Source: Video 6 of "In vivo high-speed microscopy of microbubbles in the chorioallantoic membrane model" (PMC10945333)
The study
The authors inject gas microbubbles (Definity, a clinical ultrasound agent) into the blood of living duck embryos grown outside the shell, expose the chorioallantoic membrane (CAM) to focused ultrasound, and film the microbubbles and vessels with a high-speed camera while recording acoustic emissions.

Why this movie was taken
It is the example at the vascular network scale, where many vessels of different calibers are in view; other movies show single vessels. It is brightfield with no fluorescent marker: vessels and the red blood cells in them look dark on a bright background. One ultrasound pulse is given (about 1 MHz, 5 ms long, 3.5 MPa peak negative pressure). 10x objective, 3,000 frames per second, 1 µs shutter; field about 2.65 mm across; no scale bar. The printed clock runs from -9.05 to +49.03 ms; zero is probably the start of the pulse, but this is not stated. The dark vertical band is not explained.

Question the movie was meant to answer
What happens to the microbubbles, the vessels and the blood in them during and just after a high-pressure ultrasound pulse, and where in the network?

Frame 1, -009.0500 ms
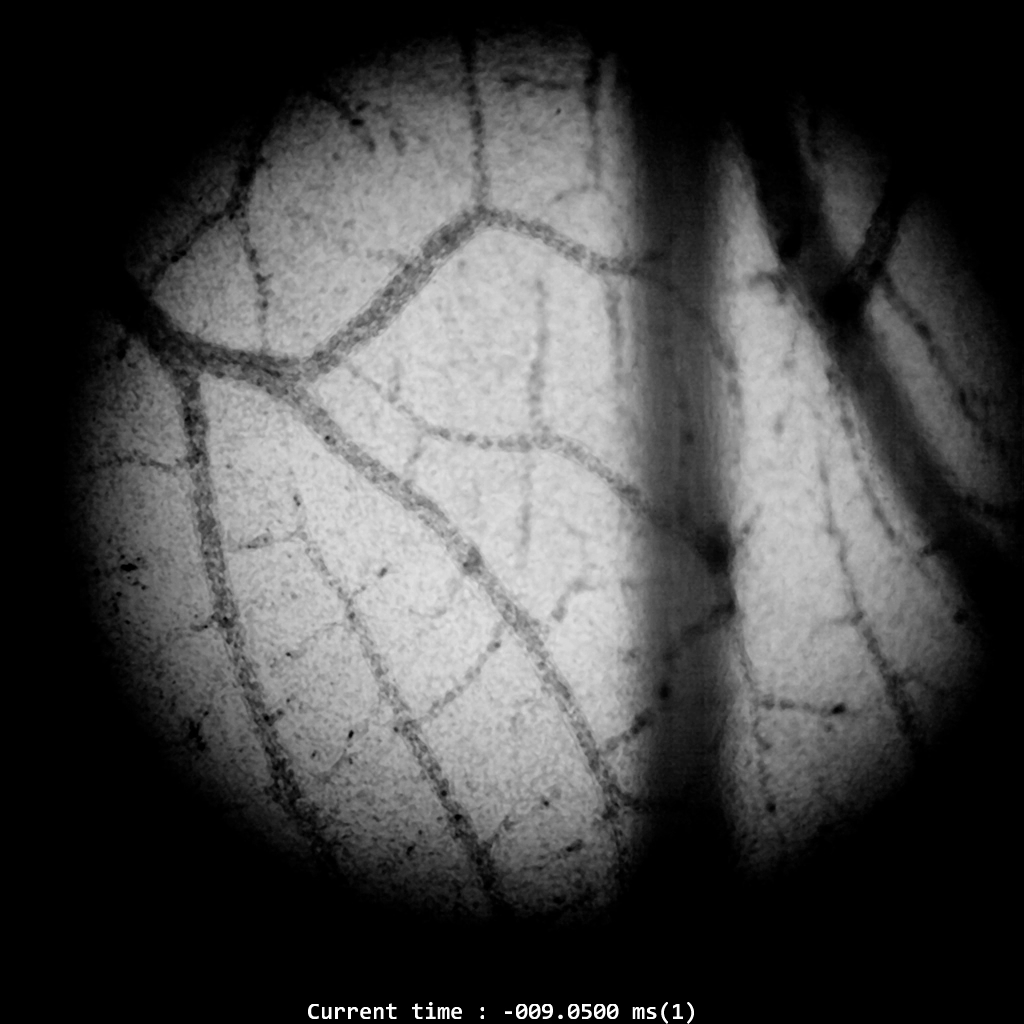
The chorioallantoic membrane is the duck embryo's breathing organ. From other work, its arterioles and venules branch through a thin stroma and connect through a dense capillary sheet beneath the outer epithelium, where nucleated red cells exchange gases. The heart drives blood through thin endothelial tubes, and the injected Definity bubbles, lipid-shelled gas spheres a few micrometres or less across, travel with it. Ultrasound makes such bubbles expand and collapse. At high pressure they can fragment, merge, push on vessel walls or breach them, so the experiment asks which vessels suffer this and whether blood is displaced or escapes.

At this moment, probably 8 to 9 ms before the pulse, the network looks intact. Hemoglobin makes the vessels dark: a trunk roughly 70 to 80 µm wide divides into tapering branches and finer twigs, while a broader, blurred vessel probably lies deeper. The red cells fill the branches as a grainy column and become sparse, almost beaded, in the finest ones. The faint mottling between vessels is probably the capillary sheet. I see no clear blood leakage or large gas pockets, although a few dark specks remain unidentified. Individual bubbles are too small to recognise here, and one frame cannot show flow or separate arterioles from venules.

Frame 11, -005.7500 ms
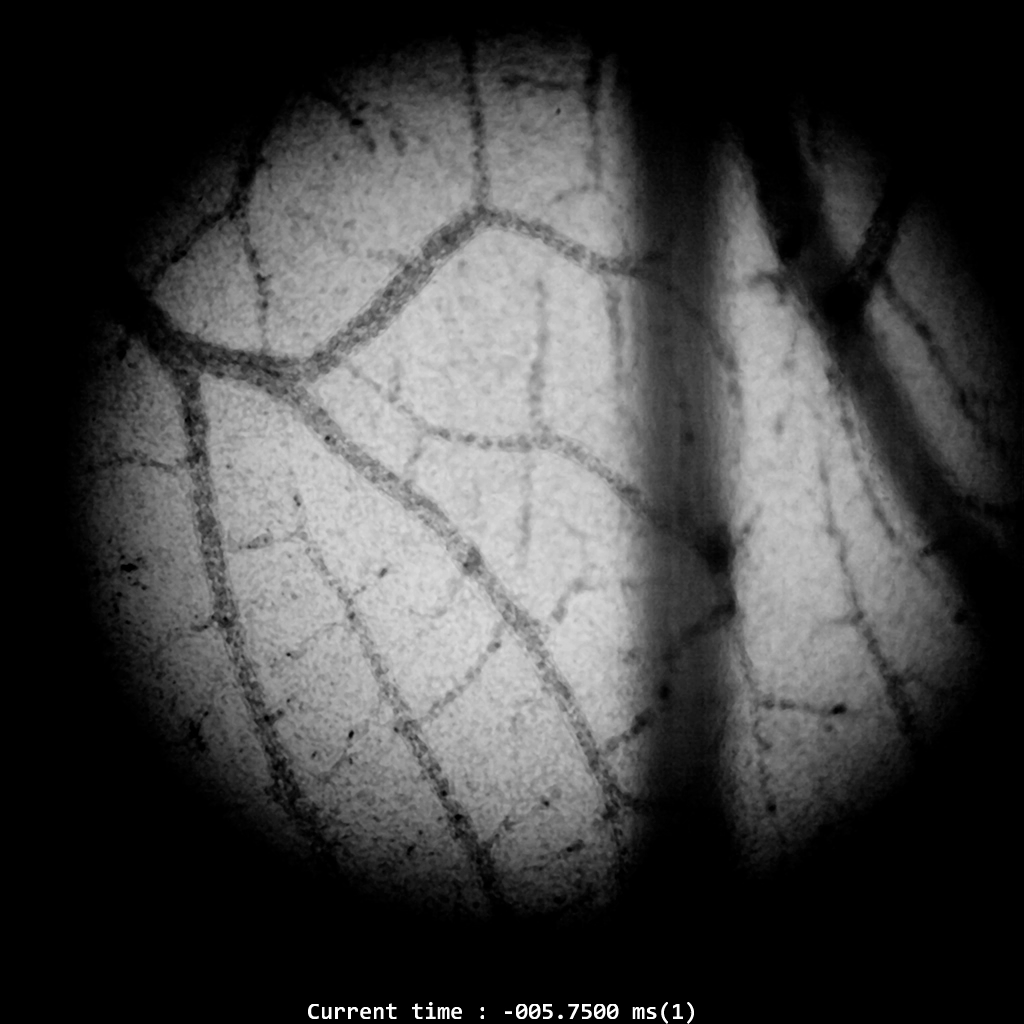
Blood is creeping through an intact network, too slowly to see between neighbouring frames. Followed along the vessels, the grain of the red-cell columns slides toward the fork at roughly 0.2 to 0.5 mm/s in both branches that meet there, then away from the fork along the trunk at about 0.3 mm/s. In these 3.3 ms that is only about 1 µm, a fraction of one nucleated bird red cell. The mottled tissue between the vessels moves less. Branches that empty into a trunk are probably venules, which return blood from the capillary sheet, although the shift is still small.

Every vessel kept its calibre and path, and no gas pocket or leaked blood appeared. The whole field brightens and dims together, which points to the lamp and not to blood content. The heartbeat, lasting hundreds of milliseconds, is far too slow to distend the walls noticeably. This gives a useful baseline: any displacement of blood or wall by many micrometres within a few milliseconds would be too fast for ordinary flow here.

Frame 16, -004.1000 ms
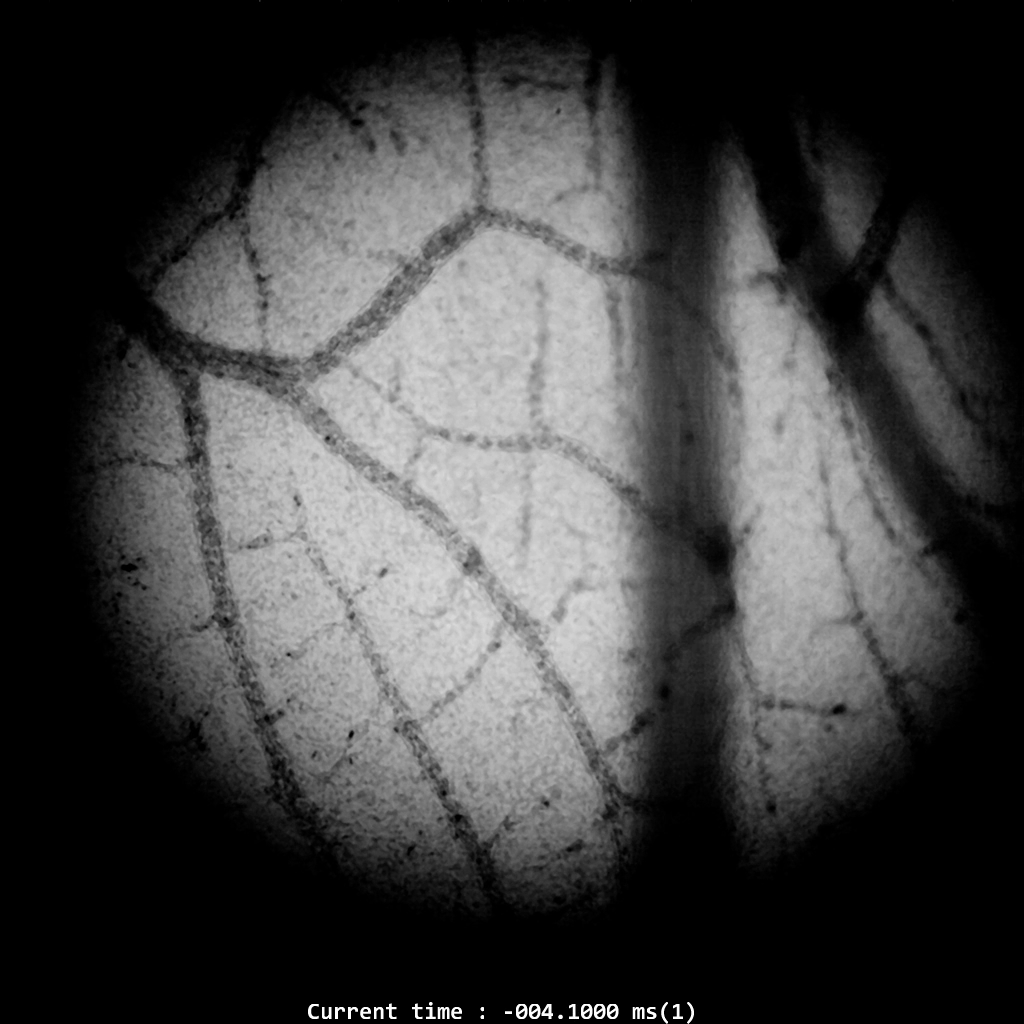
The network again shows no visible change over these 1.65 ms: walls, branch points and red-cell columns stay where they were, from the trunk to the finest twigs, and the only difference is the same field-wide flicker of the light. Nothing suggests that the tissue has yet received a mechanical push, which fits a pulse that has not started.

The quiet also says something about the bubbles. If Definity is already circulating here, as the protocol implies, its undriven bubbles are not visibly distending vessels, blocking the red-cell columns or merging into large gas pockets. That is expected, because a lipid-shelled bubble smaller than a red cell should be carried passively in plasma until sound pressure makes its gas core expand and collapse. The bubbles themselves remain unresolved, so where they lie in the network, and whether the larger branches hold more of them, is still unknown.

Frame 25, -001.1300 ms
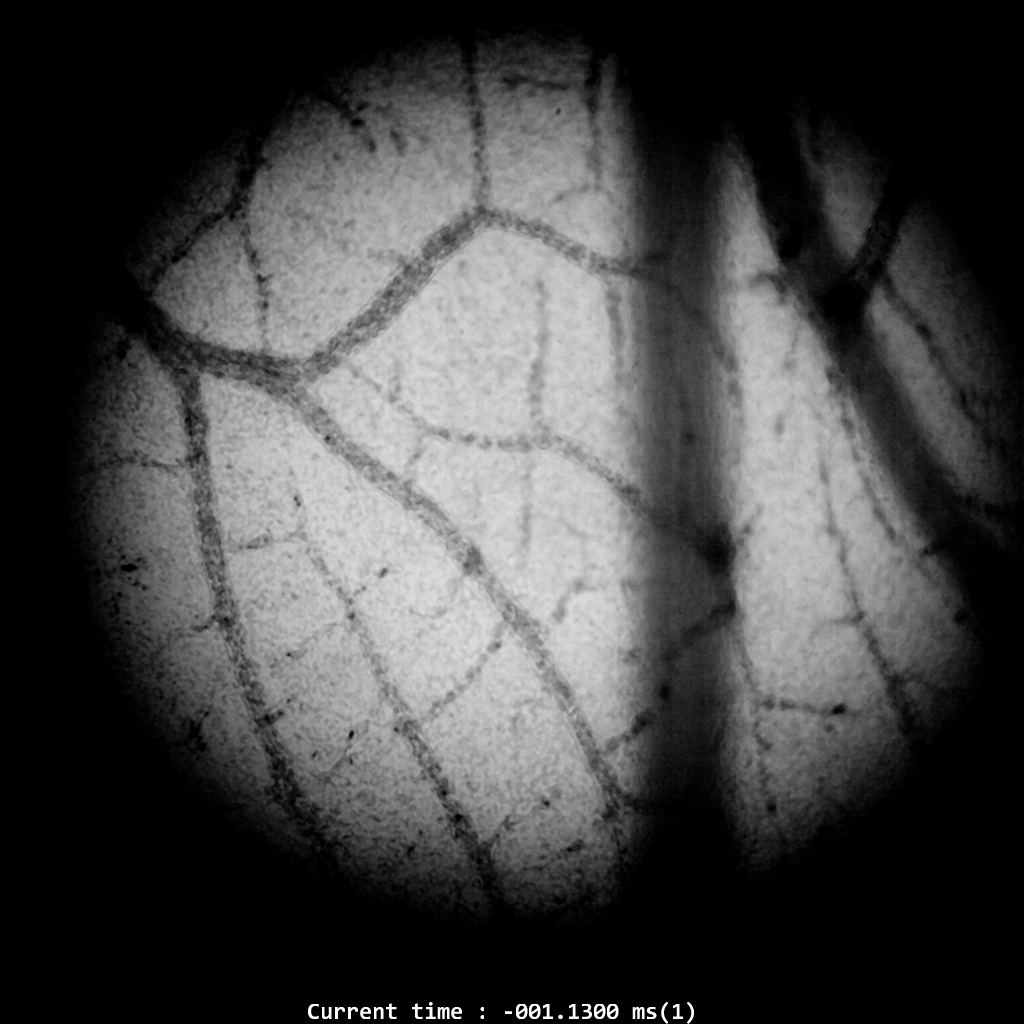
The venules are still draining slowly and look intact in the last moments before the presumed pulse. Over nearly 8 ms of baseline the red-cell columns have slid about 2 to 3 µm: the two branches of the fork move toward it at about 0.3 to 0.4 mm/s, the branch leaving the trunk on its other side moves toward the trunk at a similar speed, and the trunk carries blood away from the fork. This convergence fits venules better than arterioles. The finer beaded vessel and the fine twig beside the descending branch hardly move. Fixed dark specks hold their place while cells pass them, so the motion is flow and not a shift of the membrane.

The trunk, branches and twigs keep their calibre, and no blood has spread into the stroma. The brightness differences are again lamp flicker. The compact dark spots on several fine twigs, including one at the visible end of a short side branch, were there from the start. They are probably clumped red cells or vessels turning in depth, and should not later be mistaken for bleeding caused by the ultrasound.

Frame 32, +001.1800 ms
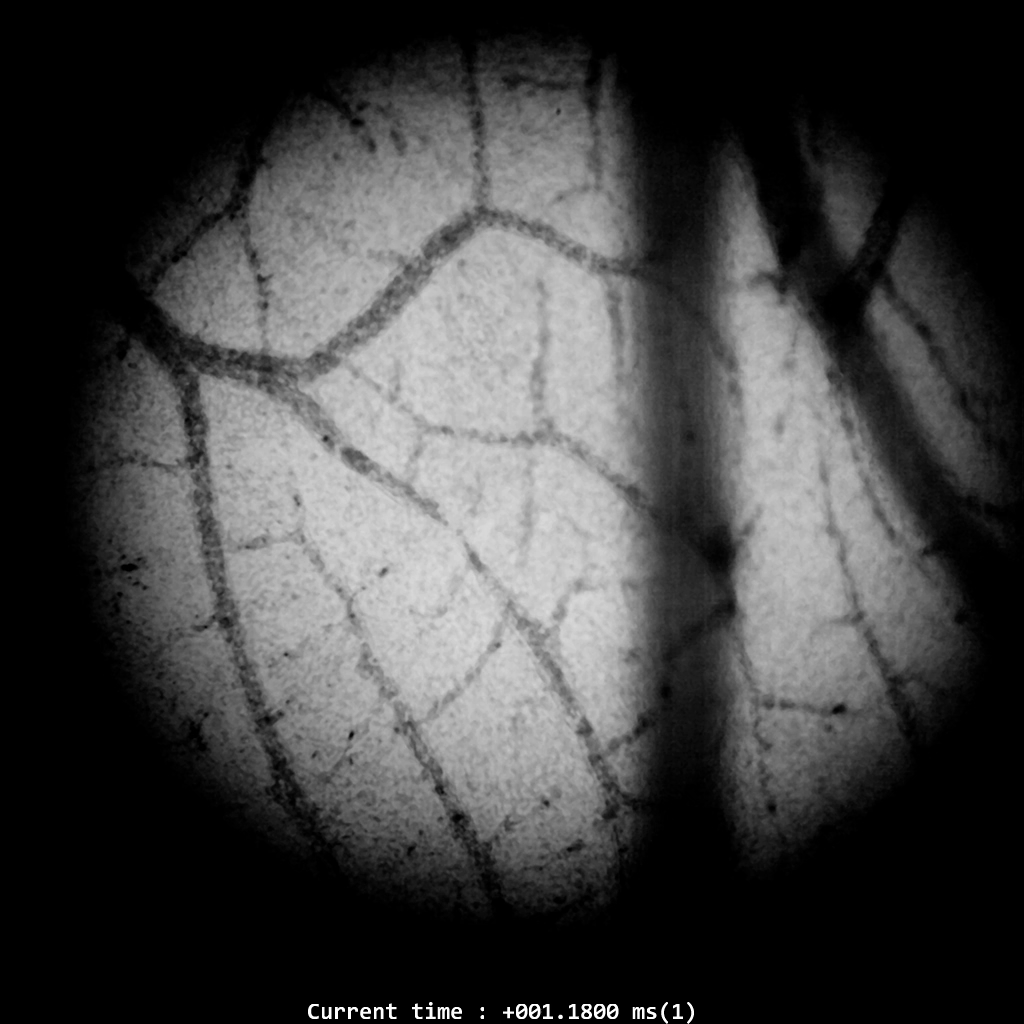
The ultrasound has reached the bubbles, and they have displaced blood in at least two vessels. At -0.80 ms gas clouds darkened several places, two of them on the branch descending from the fork; the larger, about 150 µm across, is probably many driven bubbles clustered together. By -0.47 ms a cloud of similar size lay about 190 µm to the side, over the finer beaded vessel. If it is the same cloud, it moved at roughly 0.6 m/s, probably pushed by acoustic radiation force, which can drive bubbles out through vessel walls in brain slices (PMC11798480). The branch bowed tens of micrometres toward it and recoiled by +0.19 ms. Its red-cell column is now thinned, with a packed clump nearer the fork and a pale gap of about 140 µm crossed only by a thin beaded strand.

The fine twig on the branch's other side, away from the cloud's path, is hurt too. By -0.80 ms part of its column had been shoved sideways, and it remains as a bulge some 50 to 75 µm across, possibly cells leaving through the wall. Cells near the fork now move away from it, against their earlier flow. Gas before zero means the pulse began by about -0.80 ms.

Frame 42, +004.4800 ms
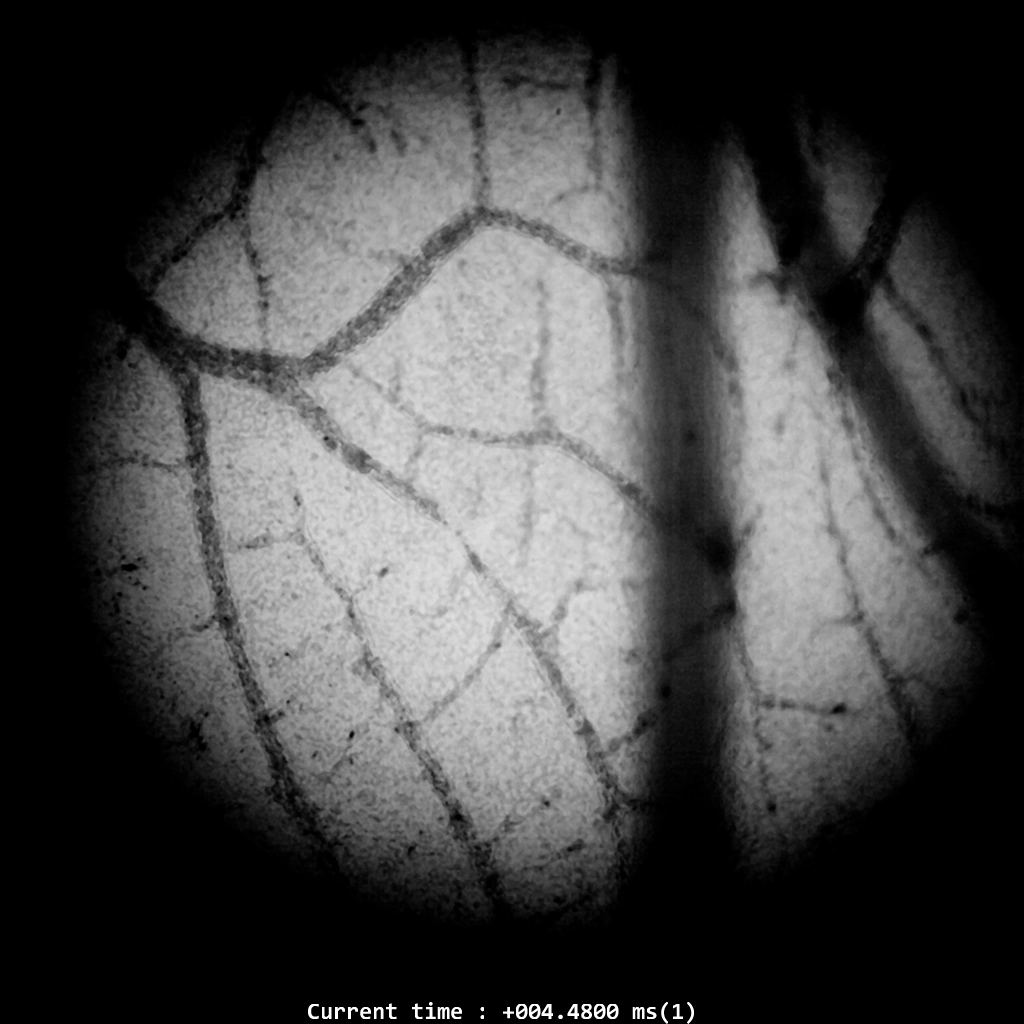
The pulse seems to end within this interval, and red cells then rush toward the injuries. Until about +3.8 ms, cells on both sides of the gap hesitate or are pushed away from it by a few mm/s. Between about +3.8 and +4.2 ms the motion changes in several vessels at once: cells on the fork side run toward the gap at about 8 to 12 mm/s, those beyond it reverse and return at about 6 to 8 mm/s, and blood in the trunk and its other branch speeds toward the fork. The vessel walls also sharpen as the membrane changes focus. A common switch about 5 ms after the first gas cloud fits the release of acoustic force, though that link is my inference. Smooth muscle could not act so fast.

The twig is probably bleeding. Its sideways bulge has grown to about 70 by 100 µm while cells in its lower part stream toward that spot at roughly 9 to 10 mm/s; the upper part hardly moves. No large gas cloud returns, though small bubbles could still oscillate unseen.

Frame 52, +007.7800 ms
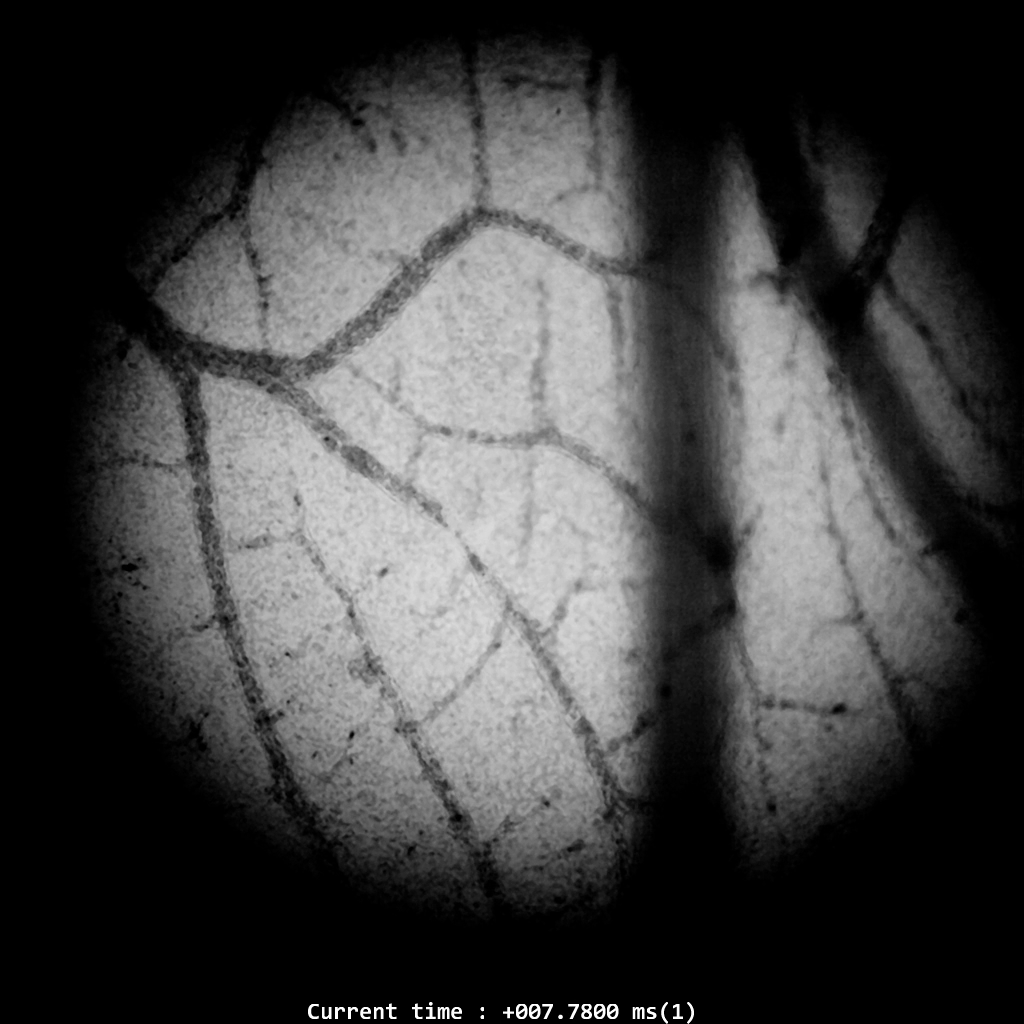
Blood now pours into the injured vessels after the pulse has probably ended, so it needs no sound to keep moving. Cells between the fork and the clump travel away from the fork at about 13 mm/s, tens of times faster than before the pulse and in the opposite direction, and the trunk feeds them by flowing backward at about 6 mm/s. A hole opening to low pressure would reverse a venule in this way, although recoil of the stretched tissue may add to the surge.

Beyond the clump the cells slow to about 9 mm/s, so some are stored or lost there, and the clump widens across the branch from about 65 to 90 µm. The front of the column advances some 15 µm, narrowing the pale gap from about 140 to 125 µm, while cells beyond it return at about 4 to 5 mm/s.

Beside the twig the dark patch reaches about 90 by 100 µm. Cells arrive from below at about 13 mm/s and almost none leave by the upper twig. Red cells are nearly incompressible, so they are probably passing through a hole in the wall.

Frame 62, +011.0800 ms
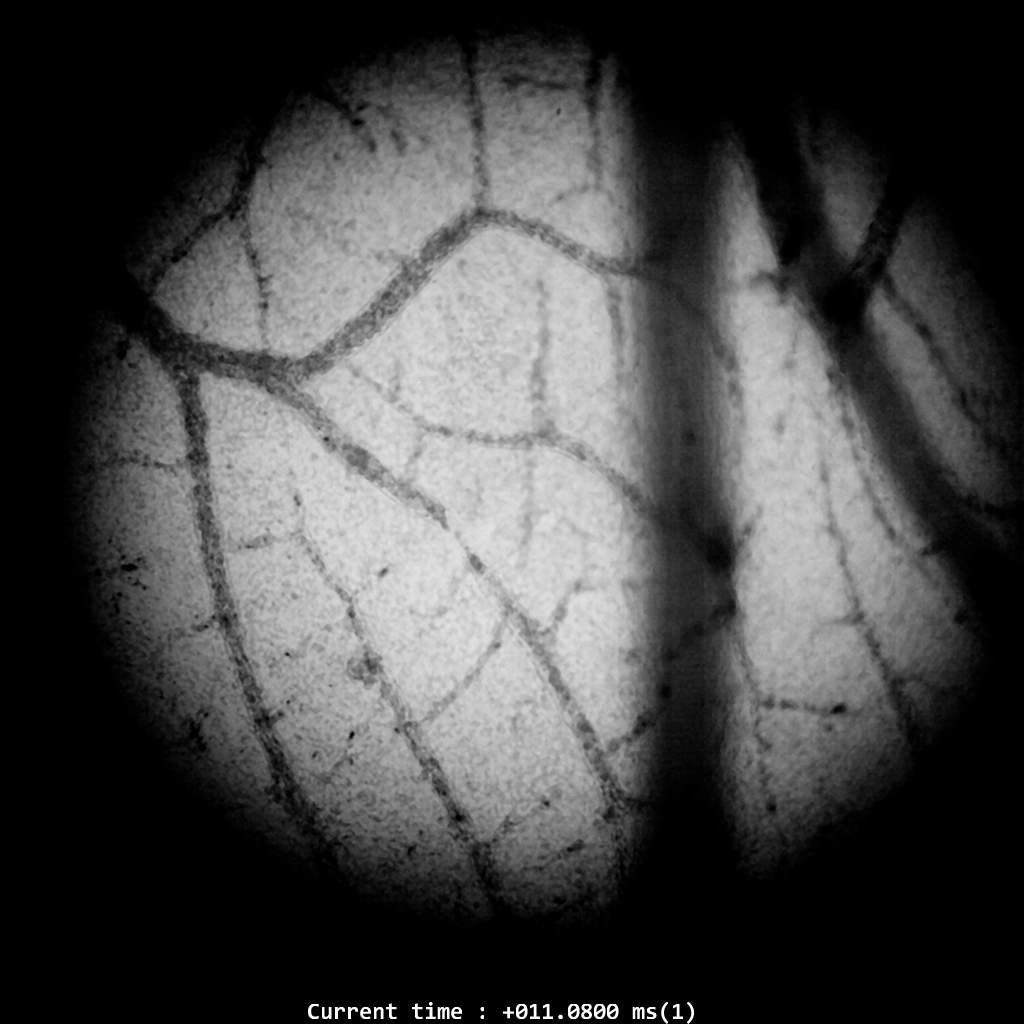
Red cells keep collecting outside their usual columns. The patch beside the fine twig is now a cluster of rounded dark bodies about 100 by 110 µm, still fed from below at about 13 mm/s. It lies on the opposite side of the injured branch from the path the gas cloud took, so it is unlikely to be that cloud's residue; individual bodies of red-cell size and the steady supply favour leaked cells, though some gas could be mixed in.

The injured branch is refilling from the fork. Cells arrive at about 13 mm/s, the thinned stretch regains much of its width, and the gap narrows from about 125 to 118 µm. Beyond the gap the return slows to about 3 mm/s.

The beaded vessel, which the cloud crossed, is also disturbed. In its part nearer the dark band, cells run toward the junction with a side twig at about 7 mm/s, but in the part nearer the fork they move only about 1 mm/s. More cells enter the junction than leave along that vessel, so blood may be escaping there too, although no pool is clear yet.

